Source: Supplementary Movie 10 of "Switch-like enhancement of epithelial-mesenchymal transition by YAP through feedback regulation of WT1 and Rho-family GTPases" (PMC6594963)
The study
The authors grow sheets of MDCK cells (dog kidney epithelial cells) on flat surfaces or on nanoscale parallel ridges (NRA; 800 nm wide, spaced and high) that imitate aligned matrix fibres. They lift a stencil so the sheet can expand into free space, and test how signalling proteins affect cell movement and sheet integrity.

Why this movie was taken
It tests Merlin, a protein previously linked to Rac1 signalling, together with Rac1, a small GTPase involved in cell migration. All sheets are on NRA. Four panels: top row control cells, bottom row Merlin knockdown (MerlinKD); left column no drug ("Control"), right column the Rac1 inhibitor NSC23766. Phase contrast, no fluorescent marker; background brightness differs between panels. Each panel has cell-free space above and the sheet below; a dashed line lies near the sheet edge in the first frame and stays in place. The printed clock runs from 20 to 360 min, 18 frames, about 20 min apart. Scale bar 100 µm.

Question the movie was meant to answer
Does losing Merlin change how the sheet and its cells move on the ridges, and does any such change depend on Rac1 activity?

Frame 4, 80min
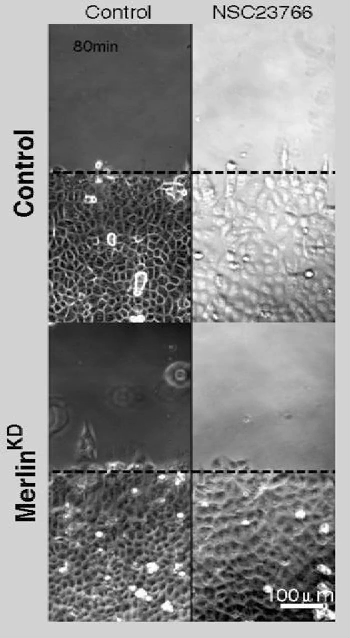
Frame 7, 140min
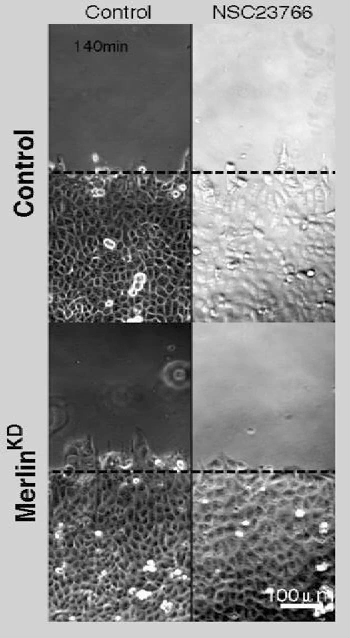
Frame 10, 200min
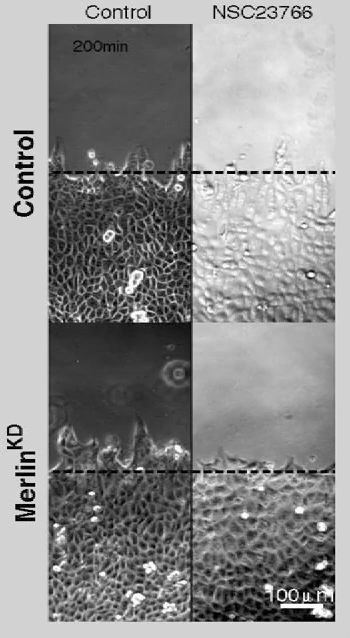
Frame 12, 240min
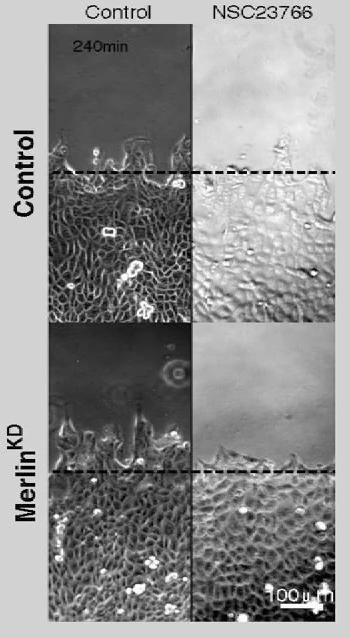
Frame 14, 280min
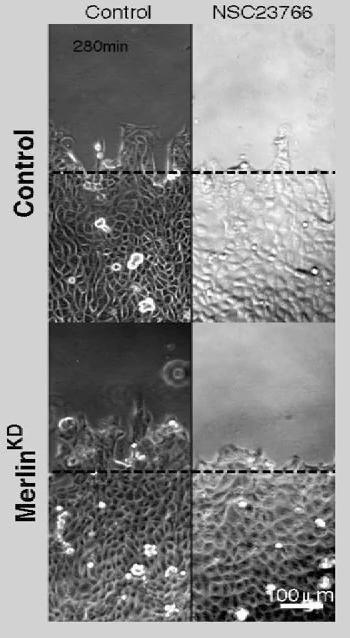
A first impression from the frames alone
Followers are mobilised from front to back, with a delay of roughly two hours. Seen: rows near the margin shift by 60-100 min, while cells 260-360 µm behind the line move clearly only after about 220 min. Known: in other epithelia, pull spreads rearward through junctions as cells stretch. Inference: Merlin loss does not abolish this spread and may let it start earlier, since untreated control followers reach a similar pace only near the end. Other explanations are a delayed autonomous start of deep cells or relief of crowding.

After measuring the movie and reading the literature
Cell sheet starts moving from front to back
In the one filmed sheet of kidney cells lacking most of the protein Merlin, cells started moving row by row from the free edge backwards over about three hours, an ordering also measured in some sheets with normal Merlin, so it is not shown to depend on Merlin.

What could not be tested comes first. There is one Merlin-knockdown field, no flat counterpart, and no traction or ERK image; the paper's E-cadherin-blocking movies, the nearest junction test, were not opened. The cause is therefore open.

When a stencil is lifted, cells at the border meet free space first. In the untreated Merlin-knockdown sheet (1 of 1 field) the rows behind join in order: within 60 µm by 30 min, at 114-133 µm by 150 min, at 285-304 µm by 250 min. The slope is 84 min per 100 µm, range 72-112. Patch tracks agree: at 285 µm, +2 µm by 240 min and +50 by 360 (n=11). Drift is about 1 µm/h. The delay is 180-220 min, longer than the first reader's two hours.

The ordering is not peculiar to Merlin loss. Of 15 fields measured, 7 show it at 10 µm/h and 5 by all three measures; among four untreated controls on ridges, two pass all three, the control in this movie passes one, and one shows nothing. None of three Rac1-inhibited fields shows it at 10 µm/h, though the Merlin-knockdown one does by the other two measures.

Does Merlin loss start it earlier? Beyond 200 µm, no: 0 of 4 thresholds exclude zero, though the interval, -60 to 60 min, could hide an hour. Within 110 µm, 2 of 4 favour the knockdown; at 110-200 µm, 1 of 4, where 30 µm/h comes an hour sooner. With one field against one, and a poorly matched control, this may be ordinary variation.

Pull from the front is inferred. The front is faster, stretching the tissue at 4-10 % per hour, from 60 to 240 min. Against simple towing, rows from 21 to 259 µm speed up together at 220 min, the steepest change coincides at 9 of 12 depths, and afterwards rear rows are faster. The left half also lags the right by 80-100 min at depth. Crowding or a chemical relay could contribute.

The source paper plots time-averaged speed against distance (Fig. 6e; Fig. 1c); I found no onset analysis in the passages read, but did not view every supplementary page. Backward waves in MDCK sheets are known (PMC4109844; PMC5990758), and Merlin is reported to orient Rac1-dependent protrusion in MDCK groups (PMC12377714). What is left as new is the onset timing in one Merlin-depleted sheet on ridges: a modest new case of a known kind.

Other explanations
These are not mutually exclusive.
1. Chemical relay (ERK/EGFR) with or instead of pull: cannot be separated here; about 40% as a necessary part; known in MDCK release assays.
2. Crowding relief or self-starting deep cells: for it, the joint jump at 220 min at 9 of 12 depths, the later rear-faster gradient and movie 9 control; against it, depth-ordered onset at 5 and 10 µm/h in several fields. About 30% as main cause of the deep onset.
3. Merlin loss speeds the wave: about 10%; slope 84 [72-112] versus 50 [0-89] in the control beside it and 50-61 in two other controls.
4. Near-edge and pace differences from control are field-to-field variation: about 50%; n is 1 field against 1.
5. Drift, dropped frames or PIV error: under 5% for MerlinKD. Less safe for the control panel, where late free-space matching fails as cells enter it (peak 0.33).

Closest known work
All opened as keyword passages, not in full.
PMC4109844, nearest for the phenomenon: wounded sheets including MDCK, with backward waves of directionality and coordination and, with HGF, acceleration and stretching. No Merlin, no ridges.
PMC12377714, nearest for Merlin: MDCK confinement release with Merlin knockout; in ERK-wave clusters the front-rear Rac1 bias persists but its axis deviates from group migration. The passages do not give row-by-row onset, and no ridges are mentioned.
PMC5990758: backward velocity waves in released MDCK strips, model in which advancing cells pull followers.
PMC7235313: model of a polarisation wave recruiting stationary rows after barrier removal.
Das et al. 2015 on Merlin in followers: from memory, not found by search, not read.
Left as new: the timing of onset by depth in one Merlin-depleted sheet on ridges.

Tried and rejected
First PIV (radius 6 px) saturated at 43 µm/h; widened to 9 px. One multi-movie run returned nothing and was redone. 'Rac1 inhibition abolishes the delay' is rejected as threshold-dependent: at 10 µm/h 0 of 3 NSC fields show it, but MerlinKD+NSC gives 42 [42-84] at 5 µm/h and 34 [14-126] at half-maximum; control+NSC in this movie gives -28 [-28, 0] and 56 [0, 63], and has early step-to-step jitter; movie 8 control+NSC gives 0 throughout. ITX3 sheets (2) and the flat sheet hardly move at depth, so a delay there is not measurable. YAP-OE passes at 10 µm/h only (39 [29-52]); at 5 µm/h and half-maximum its interval touches zero. YAPKD+Y-27632 passes two of three (203 [99-250], 130 [0-268], 74 [65-159]) with deep rows often never starting. My first version wrongly called the YAPKD sheet weak: it passes all three, though slowly moving.

